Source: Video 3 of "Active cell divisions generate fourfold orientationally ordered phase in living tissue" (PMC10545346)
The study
The authors film living embryos of the crustacean Parhyale hawaiensis with multiview light-sheet microscopy, about three days after egg lay, before the limbs grow out. They track cells in the trunk ectoderm, then a single cell layer, to study how cell behaviour relates to tissue order and tissue movement.

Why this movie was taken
It is one of the general 2D and 3D views of the developing embryo. It shows one transgenic embryo with a fluorescent nuclear marker (greyscale, bright = nuclei); no treatment is mentioned. The curved surface was computationally extracted and flattened into a single 2D panel, most likely by the angle-preserving (conformal) mapping the paper uses, so apparent sizes can be distorted across the image. The file has no descriptive caption, and the orientation of the body axes is not labelled. Frames are 5 min apart; the printed clock runs from 72:30 to 91:55 h, which matches hours after egg lay. Scale bar 50 µm.

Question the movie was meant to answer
How do the number, arrangement and movement of cells in the embryonic surface tissue change over this period?

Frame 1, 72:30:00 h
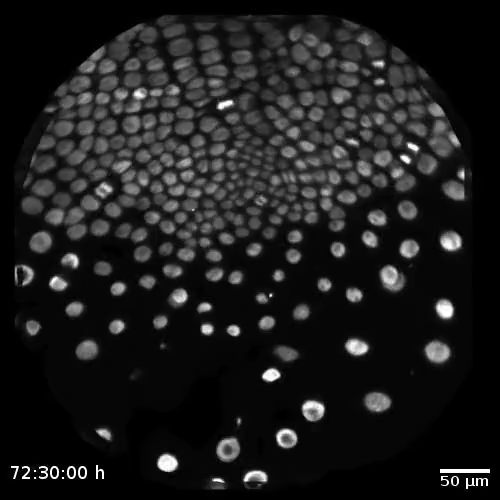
The trunk ectoderm of this *Parhyale* embryo is a single-layered epithelium over yolk, seen here only through its nuclei; cell borders are unlabelled, so arrangement is inferred from nuclear positions. Other work shows that in this crustacean, scattered ectodermal cells align into transverse rows, the grid, starting anteriorly and adding rows posteriorly. Each row then divides in largely axis-aligned rounds to build a segmental unit, while the germ band elongates. The movie can therefore test how division, alignment and tissue flow are coupled.

At 72.5 h the tissue is already partly ordered. Well-spaced nuclei line up in files and rows over much of the upper germ band, clearest on its left, whereas the central patch holds small, crowded nuclei without obvious rows. That patch is probably the posterior region not yet incorporated into the grid, but the axes are unmarked and flattening distorts apparent size. Proliferation is under way: condensed metaphase plates and separating anaphase chromosomes appear at scattered sites, so division is not synchronous across the whole sheet.

Beyond the germ band margin, nuclei become sparse and often larger and brighter, probably belonging to extraembryonic cells spread thinly over the yolk. One frame cannot yet reveal movement.

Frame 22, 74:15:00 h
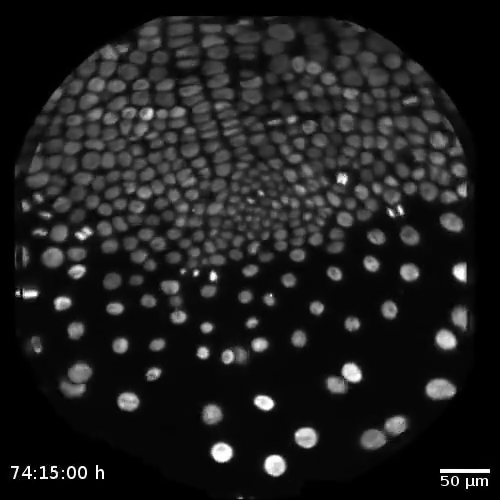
The ordered ectoderm is entering an oriented round of division that doubles rows into paired daughter rows. At the start, one cell had a metaphase plate lying along its row. Its chromosomes then separated along the file, and later divisions appeared in cells progressively farther out on both sides. Files away from the crowded patch also divided, leaving stacks of short nuclei flattened across the file. This resembles the mitotic waves known in malacostracan crustaceans, which spread laterally from near the ventral midline. It supports reading the file direction as anterior–posterior and the crowded patch, where order remains weak, as posterior. Aligned spindles would add cells along the body axis while preserving the lattice.

The germ band margin shifts about 20–25 µm into the sparse territory, but the extraembryonic nuclei move similarly, so this could be flow or whole-embryo drift. Scattered mitoses continue in the patch and at the margin. The abruptly doubled extraembryonic nuclei show no mitotic figures and are probably fusion artefacts or deeper nuclei, not divisions.

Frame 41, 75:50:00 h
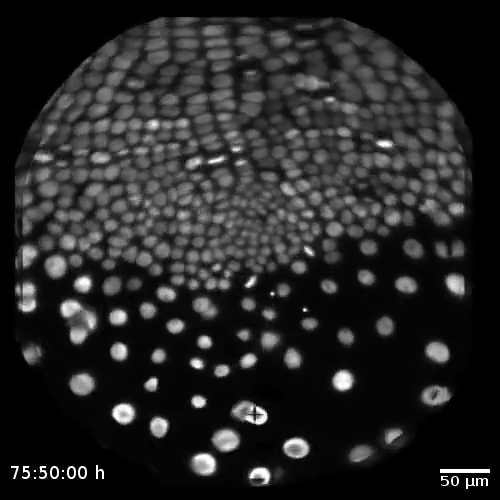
The division round is passing to rows nearer the crowded patch, consistent with the grid maturing from anterior to posterior. Cells in one such row now carry metaphase plates lying along the row, a few beside separating chromosomes, with further dividing cells out toward both flanks. Farther anterior, the daughters that were thin and stacked have swollen and spaced out while keeping their file, as expected when nuclei re-expand after mitosis. A few anterior cells also divide, perhaps in a second round, though lineage is needed to prove it.

Orientation is less uniform outside the lattice: one lateral cell's chromosomes separated across the file direction, and dividing margin cells left four small nuclei in a line along the margin.

Lattice, margin and extraembryonic nuclei all shifted by roughly 10 µm, so drift still cannot be excluded. Some faint doubled nuclei travelled past their neighbours, favouring cells at another depth over pure fusion artefacts.

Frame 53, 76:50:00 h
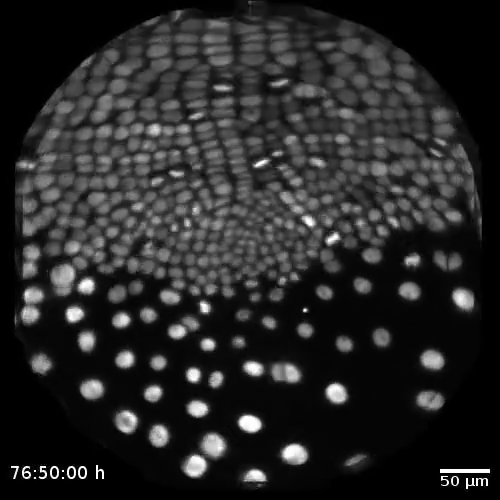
The division round has continued into the newest rows. Cells that held metaphase plates beside the crowded patch separated their chromosomes along the file within about 20 min. Their daughters now form tight stacks of flattened nuclei, while plates and separating chromosomes appear farther out on both flanks. This again fits midline-to-lateral spread, although right-side plates are tilted where the files fan out.

Well anterior of this front, two metaphase plates flank one file at nearly the same level. This bilateral pattern strengthens the case for a later round beginning near the midline, probably under positional timing, though lineage is still needed.

Along one flank's margin, successive cells divided with chromosomes parting roughly along the margin, which would lengthen the edge rather than add lattice rows.

Two extraembryonic nuclei have become compact and bright, possibly entering mitosis, though dying cells can look similar. Lattice and extraembryonic nuclei again shifted together, by only about 5–10 µm, leaving flow and drift unresolved.

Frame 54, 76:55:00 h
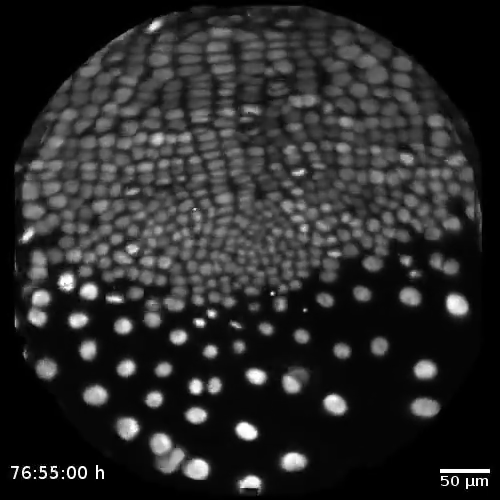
The ectoderm has advanced through far more of its division program than the 5 min on the clock would allow. The two plates flanking the central file are gone, replaced by thin paired nuclei along their files, and a new plate already lies in a neighbouring file about one row nearer the patch. Near the patch most earlier plates have also become daughters. Only about a third of the bright mitotic figures reappear in place, whereas roughly three-quarters or more normally survive a 5-min step. Lattice, margin and yolk-covering nuclei have all shifted about 7–9 µm, as much as they otherwise move in 30 min or more. Imaging therefore probably paused here, so what looks like very fast tissue movement is more likely slow movement that went unrecorded.

Across that probable gap, cells beyond the germ band margin entered mitosis too. A compact nucleus flagged earlier has given way to a pair of small, condensed bodies, so it was most likely dividing rather than dying. Neighbours that held ordinary interphase-like nuclei now carry metaphase-like plates. Several cells here divide close together in time, but their exact sequence is lost.

The pair lies obliquely, without the shared spindle axis of the lattice. These divisions probably supply the margin or the sheet over the yolk rather than grid rows. In the anterior lattice, by contrast, division stays aligned with the files.

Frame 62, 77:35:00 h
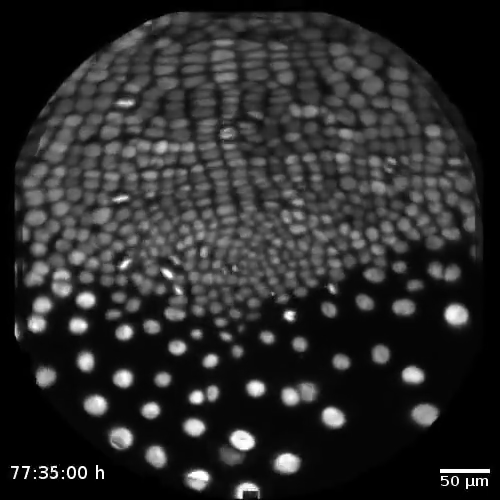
The later division round is moving backward along the midline, one row after another. Two neighbours in the central and adjacent file formed plates together and parted along their files by 77:15. The next dividing cell in the central file, about 20 µm nearer the patch, held a plate by 77:20 and appears to be separating now. Lateral cells follow on one flank, including one still in metaphase, so position probably sets mitotic timing, though lineage remains untested.

Beside the patch, several plates lie obliquely, showing that spindle alignment is still loose there.

Beyond the margin, the earlier condensed pairs have re-expanded into small rounded nuclei, confirming that those cells divided. A marginal neighbour has stayed condensed for about 35 min, its plate turning by roughly 90°, whereas lattice plates typically part within 10–15 min. Its spindle may be rotating or its division delayed.

Lattice, margin and yolk-covering nuclei shifted together by about 10 µm, so there is no clear sign of the germ band advancing over the yolk.

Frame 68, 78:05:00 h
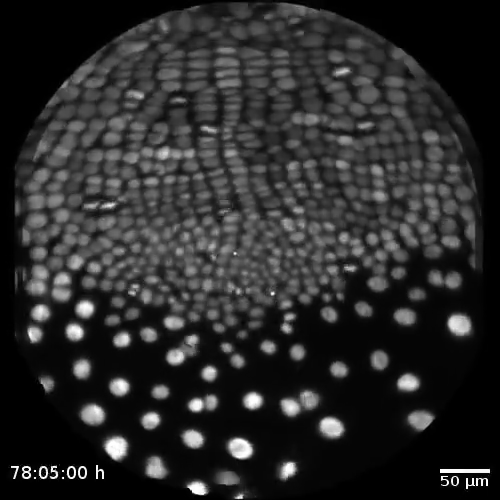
The later division round is now spreading outward through the lattice more than it steps backward along the midline. The central-file cell parted along its file by 77:40. A cell in the adjacent file formed a plate at about the same level by 78:00, and new plates have appeared farther out on both flanks. Nearer the patch, two lateral neighbours in one row held plates together around 77:55, while a central-file cell went from plate to apparent separation by 78:05. Timing thus looks locally coordinated but does not follow one smooth wavefront.

The delayed marginal cell has finally divided: its condensed chromatin formed a V by 77:40 and is now two small bodies. Its mitosis therefore lasted nearly an hour, probably because chromosome alignment or segregation was slow.

Faint bodies slip past fixed neighbours beyond the margin, one by roughly 20 µm within 5 minutes. They are probably motile cells at another depth. Lattice and yolk-covering nuclei again shifted together, by about 8 µm, so independent germ band advance remains unproven.

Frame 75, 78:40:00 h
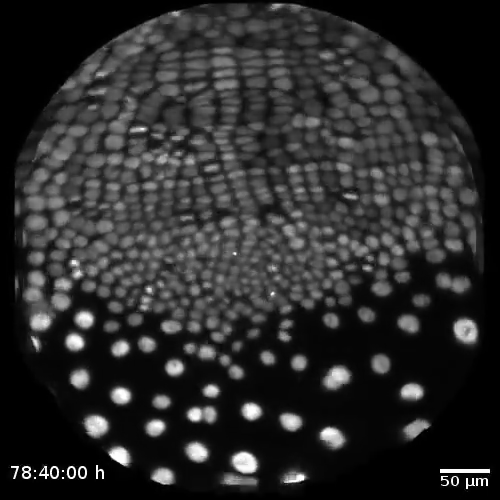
The lattice is adding cells through a local burst of division on one side of the midline. A cell beside the central file held a plate at 78:05 and parted along its file by about 78:20. Its lateral neighbours formed plates at 78:15–78:20, the outer one first, and by 78:30 most had become pairs. This fits roughly midline-to-lateral timing, but not strictly cell by cell. About 35–40 µm nearer the patch, another cell in the adjacent file has just parted along it. The opposite flank shows only isolated plates, so the two sides are not tightly synchronized.

At the patch margin, two neighbours with oblique plates have divided almost together.

The most anterior rows barely moved, whereas the margin shifted roughly 4–8 µm and many yolk-covering nuclei about 10 µm posteriorly. This gradient is better evidence for axial stretching than the earlier uniform shifts, though flattening could contribute.

A faint body left one yolk-covering nucleus and reached another roughly 25–30 µm away, strengthening the case for motile cells at another depth.

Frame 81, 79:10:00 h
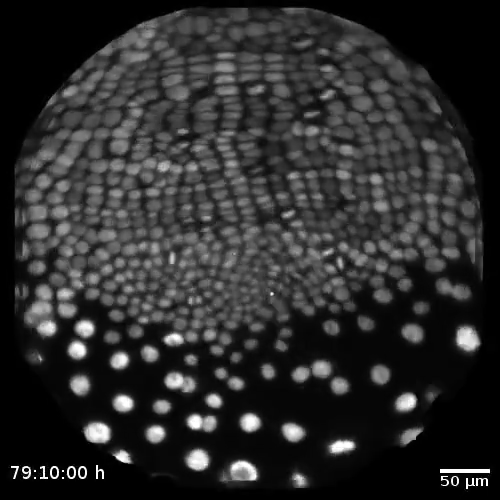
The lattice's division burst has switched sides. The flank that was quiet half an hour ago now has a string of plates stacked along neighbouring lateral files, well anterior of the patch. One plate appeared by 78:45 and several more from 79:00. The earlier burst on the other flank has mostly resolved into short paired nuclei. The two sides therefore run similar programs out of step, probably timed by local position rather than one shared clock. Some of the new plates are tilted.

In the crowded patch, spindles are less constrained. One cell's plate looked oblique at 78:55, stood upright by about 79:05, and its chromosomes have now parted across the file axis. Another upright plate sits nearby. Such divisions would add width, before the lattice's axial bias is imposed.

Beyond the margin, two bodies lingered, then jumped about 20–25 µm in five minutes, suggesting stop-and-go motile cells, though fusion errors remain possible.

Anterior rows moved about 5 µm, the margin 8 µm and many yolk-covering nuclei 8–14 µm posteriorly, again consistent with axial stretching plus drift.

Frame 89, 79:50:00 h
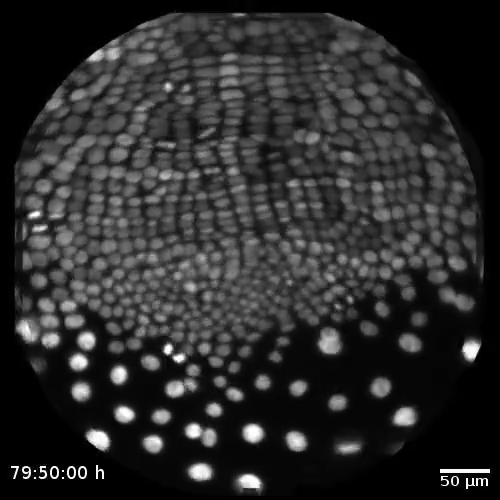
The division program has now reached the most lateral files. On one flank, two neighbours in the same row near the edge of the view formed plates about ten minutes apart, inner cell first (79:25, then about 79:35), and parted along the file in the same order. This fits midline-to-lateral timing. The opposite flank's anterior burst has resolved into short daughters, while oblique and row-aligned plates reappear beside the central file on the other side.

Axial bias is not absolute: one large anterior cell's plate turned upright by 79:35 and its chromosomes parted across the file. It may be a different cell type or a misoriented division.

A marginal cell stayed condensed for at least 25 minutes before splitting obliquely by 79:45, so slow mitosis recurs there.

Beyond the margin, one body can be followed between nuclei before a jump of about 20 µm, favouring a motile cell.

Posterior displacement was about 3 µm anteriorly, 7–8 µm mid-lattice and 12 µm at the margin, similar to many yolk-covering nuclei. This is again consistent with axial stretching, without advance over the yolk.

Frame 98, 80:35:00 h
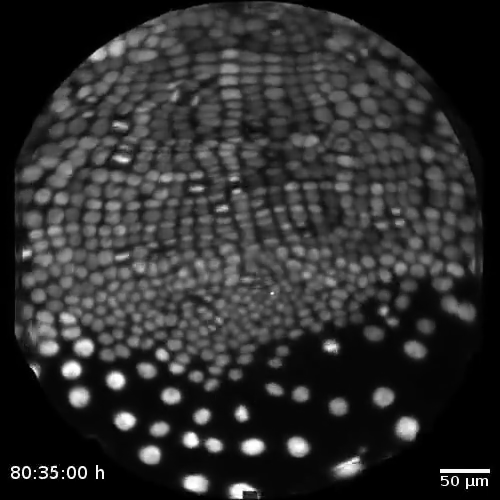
The germ band is lengthening along its axis while oriented divisions continue. The most anterior rows moved about 3 µm anteriorly, mid-lattice rows about 4 µm posteriorly, and the margin about 7–13 µm posteriorly. Opposite movements cannot be simple drift, although a change in flattening could contribute. Many yolk-covering nuclei moved a similar 5–10 µm, so independent germ band advance remains unproven.

Division timing again spreads laterally. In a young row beside the patch, plates present at 80:00–80:10 were followed by one about 35 µm farther out by 80:30. On the opposite flank, an inner cell held a plate from 80:00, and short pairs now lie along two neighbouring files. A central-file cell and a far lateral cell each parted along their files by about 80:20.

At the margin, the earlier oblique pair has re-expanded, and another cell stayed condensed for about 20 minutes before splitting obliquely. Two yolk-covering nuclei have become compact and angular, possibly entering mitosis. A diffuse body left one of them, consistent with a motile cell at another depth.

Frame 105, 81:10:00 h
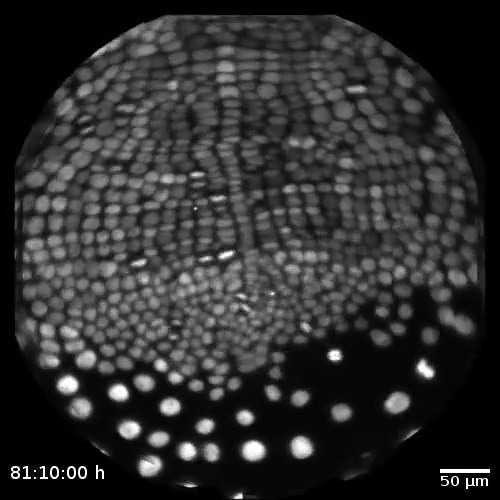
The youngest lattice row beside the patch is dividing with a tight, but not strictly midline-to-lateral, sequence. A lateral cell parted along its file by 80:45. The cell nearest the central file formed a plate only around 81:00, and two others farther out, probably in the same row, followed by 81:05. All three plates still lie along the row. Local cell state probably modifies a general positional schedule. In the anterior lattice on the same flank, cells completed file-aligned divisions, whereas the patch again shows oblique figures.

Of the two yolk-covering nuclei suspected of entering mitosis, one regained a round interphase shape, so I retract that call. The other has stayed condensed for about 30 minutes while its plate changed tilt without clear anaphase, suggesting spindle rotation or delay. A flank neighbour has now condensed too.

Anterior rows shifted 0–3 µm anteriorly, while the patch border moved about 7 µm and the margin about 9 µm posteriorly, again suggesting axial stretching; yolk-covering nuclei moved unevenly, leaving independent advance unresolved.

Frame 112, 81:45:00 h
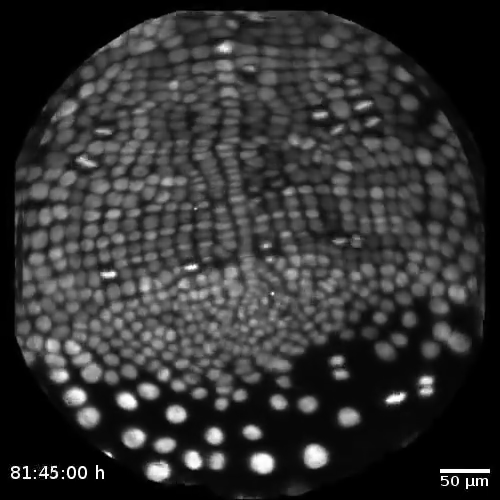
Neighbouring yolk-covering cells are dividing in sequence. The cell condensed for about 30 minutes parted by 81:15, favouring a slow mitosis over arrest. The flank neighbour's plate turned from oblique to nearly transverse by 81:20 and parted axially by 81:35, while a third nucleus condensed by 81:30 and now holds a plate. The plate turning probably reflects spindle rotation.

In the young row's earlier trio, the inner and outer cells parted first, with the middle one following by 81:20. On the opposite flank, a cell beside the central file formed a plate by 81:30 and parted along the file by 81:40; two lateral cells followed with plates at 81:35, fitting midline-to-lateral spread. One anterior flank went from one clear plate to four within about five minutes, again suggesting local coordination.

Patch cells still divide obliquely or across the axis. Anterior and mid-lattice rows moved little, whereas the margin shifted about 9–10 µm posteriorly. This fits continued stretching, but yolk-covering nuclei moved comparably.

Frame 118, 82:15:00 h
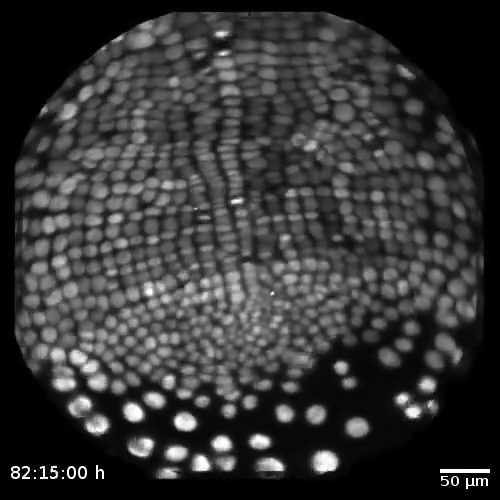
The local division bursts are resolving into new rows while mitosis resumes at the midline. In the youngest row, the two lateral cells parted along their files by 81:55, the inner apparently slightly first; two opposite-flank neighbours also parted along theirs. The anterior flank cluster has gone from metaphase plates to small daughters within about 30 minutes. A midline cell farther anterior kept its plate until about 82:05, then split axially, while a mid-lattice cell beside the central file formed a plate by 82:05 and still holds it.

At the patch border, short files of squarish nuclei look clearer than before, probably grid order extending posteriorly.

The third yolk-covering cell parted obliquely by 82:10 after at least 30 minutes condensed, so slow mitosis recurs there; earlier daughters have rounded up.

Anterior rows moved about 3–4 µm anteriorly, mid-lattice 1–6 µm and yolk-covering nuclei 8–10 µm posteriorly, consistent with axial stretching. The yolk-covering nuclei also moved about 9 µm sideways, unlike mid-lattice, suggesting relative sliding or flattening distortion.

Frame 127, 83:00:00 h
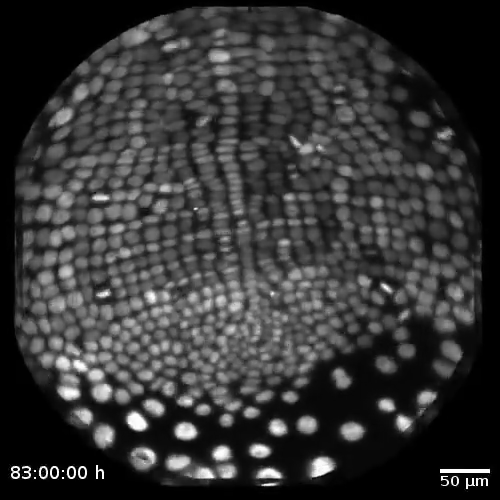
The lattice is correcting at least one spindle before adding cells along the body axis. In the youngest row, two lateral neighbours condensed by 82:20, one with its plate standing nearly along the file. By 82:30 both plates lay along the row, and by 82:40 both cells had parted along their files. A rotating spindle would explain this, so axial bias may be imposed as late as metaphase. A cell about 60 µm farther lateral, in the same or an adjacent row, condensed by 82:50 and now holds a plate, again fitting outward spread.

Beside the central file, the earlier plate resolved and another appeared about 10–15 µm posteriorly. A patch cell held an oblique plate before splitting by 82:50.

Beyond the margin, two nuclei drew together into a bilobed outline; overlap or a shared cytoplasm is possible.

The most anterior rows moved about 2–5 µm toward the head, while mid-lattice rows moved roughly 3–8 µm and the margin and many yolk-covering nuclei about 8–10 µm posteriorly. Opposite movements at the two ends continue the stretching pattern.

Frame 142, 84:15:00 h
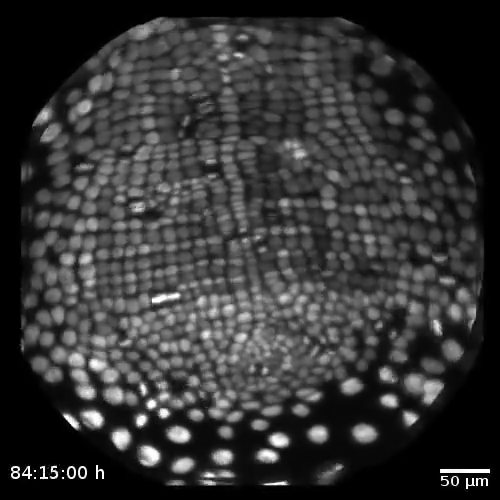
The germ band is narrowing toward its midline while it multiplies cells in short, local bursts. Both flanks moved inward step after step, so a block of lattice that was about 200 µm wide at 83:00 is now about 170 µm wide. The files stayed continuous and packed closer together, from about 16 to 15 µm apart, so cells probably narrowed rather than slipped between each other, and dark yolk-covered gaps opened beside the flanks. Part of the inward shift came in one step at 83:30, probably a change in flattening, but the rest was gradual.

On one mid-lattice flank, a lateral cell's plate at 83:00 was joined by plates nearer the midline by 83:10. By 83:40 several adjacent files held stacked daughters, so this burst did not run strictly midline to lateral. Thin, bright figures also stacked up in the anterior central file around 83:25–83:40. In the youngest rows, far-lateral plates parted along their files by 83:40, and two neighbours closer in now hold end-to-end plates along the row.

Patch spindles remain less constrained: an upright plate at 84:00 has parted across the file axis. At the margin, a cell compact from about 83:35 split obliquely around 84:00, another slow mitosis. Anterior rows moved about 6–7 µm toward the head, while the posterior lattice and the margin moved about 3–6 µm back, so the band lengthened as it narrowed.

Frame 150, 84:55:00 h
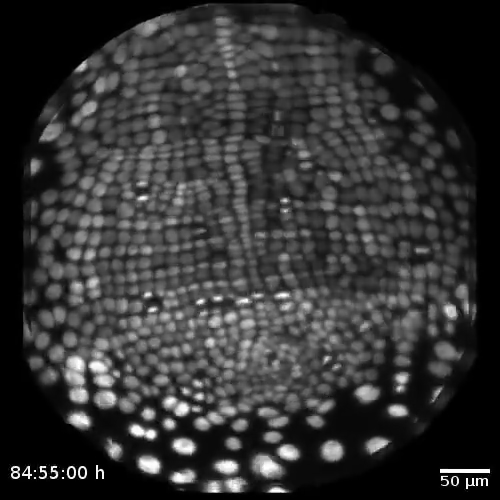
The youngest complete row is dividing in a sequence that runs from one flank toward and across the midline, opposite to the midline-to-lateral order often seen earlier. The two end-to-end plates began parting by 84:20. Cells nearer the central file held plates at 84:30–84:40 and mostly parted by 84:50, while plates now lie at the midline and just beyond it. A farther lateral cell divided around 84:50, so the spread was not one-way. Local readiness or neighbour coupling probably modifies positional timing, yet the divisions still follow the files. Pairs on both mid-lattice flanks also parted axially.

At the patch margin, several neighbours condensed around 84:30–84:40 with mixed spindle orientations and left a cluster of small daughters by 84:50. Their coordination apparently does not require shared alignment.

Anterior and mid-lattice rows hardly moved, whereas the central margin shifted about 12 µm posteriorly, consistent with continued axial stretching. Yolk-covering nuclei moved about 8–17 µm, so advance over the yolk remains unproven.

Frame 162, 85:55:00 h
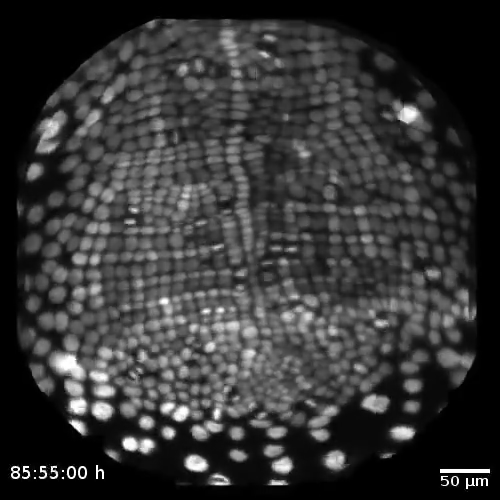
The youngest row is finishing its division while a later round resumes beside the midline. Its spread has crossed the central file: midline cells parted by 85:15, and a cell on the opposite flank held a plate at 85:35 before giving daughters. Two far-lateral neighbours, in plates at 85:05, also parted along their files by 85:25, so the round ran both across and outward from an already dividing stretch.

Farther anterior, cells on one side of the central file divided axially, with figures appearing at successively more posterior levels from 85:35. Several cells across the midline now do the same, suggesting shared positional timing.

Spindles are less constrained elsewhere: the patch shows oblique figures, and anterior cells show tilted or upright ones.

Two touching yolk-side nuclei separated again, arguing for close apposition or overlap rather than fusion. Large diffuse bright bodies at the flanks are probably at another depth.

Anterior rows barely moved, whereas the central margin shifted about 9–13 µm posteriorly, consistent with continued stretching. Nearby yolk-covering nuclei moved 10–17 µm, so advance over the yolk remains unproven.

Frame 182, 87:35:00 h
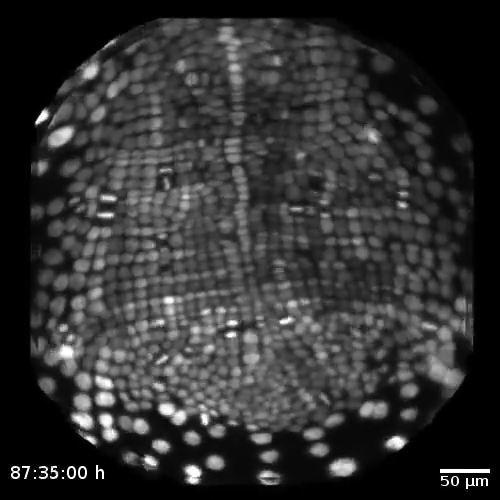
The next row posterior is now dividing, and it repeats the flank-to-midline order of the row before it. Two lateral neighbours held end-to-end plates at 86:45 and parted along their files by 87:00. A cell nearer the midline then held a plate, another beside the midline followed by 87:20 and has now parted, and a plate lies across the midline. Some opposite-flank cells apparently began by 86:30, so this is not a single sweep. The repetition makes local neighbour timing a better explanation than chance, though inherited cell age could do the same.

In the older lattice, far-lateral cells on both flanks have just parted along their files at similar levels, suggesting shared positional timing. In the patch, two oblique plates at 86:10 parted by 86:30, and another is oblique now.

Young rows barely moved posteriorly, whereas the central margin shifted roughly 10–15 µm, placing the recent lengthening mainly within the patch. Nearby yolk-covering nuclei moved about 7–14 µm, so independent advance remains unproven.

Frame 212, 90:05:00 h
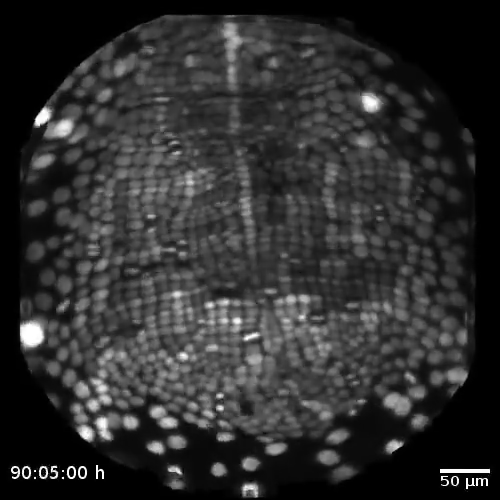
The germ band's flank margin is proliferating while the lattice incorporates another posterior row. Large, bright marginal nuclei on one flank condensed from about 88:00, with several plates still present at 88:35, and by 89:15 a cluster of smaller nuclei occupied their place. Neighbours therefore divided close together without the lattice's rigid orientation, probably enlarging the edge.

In the next young row, two lateral neighbours held end-to-end plates at 89:40, and a plate now lies beside the midline. An opposite-flank figure at 89:15 again argues against a single sweep. Mid-lattice cells divided axially in short bursts, as did anterior central-file cells around 88:25–88:50.

Movement has changed pattern. Mid-lattice rows slid about 10–14 µm toward the head, whereas the most anterior rows moved about 3 µm, the young rows about 1–6 µm, and the patch little. The lattice therefore lengthened in its posterior half and was compressed anteriorly, just where nuclei now form thin transverse bands, which fits a shallow furrow. Surface extraction could still distort the bands, and about 3–4 µm of the slide came in one abrupt step at 88:05.

A gap in the patch opened in that same step, nearly closed by 89:05, and reopened at 89:15 and again at 89:40; it is small now. Nuclei reappeared in it within minutes, so extraction leaving the cell layer is likelier than a wound or invagination.

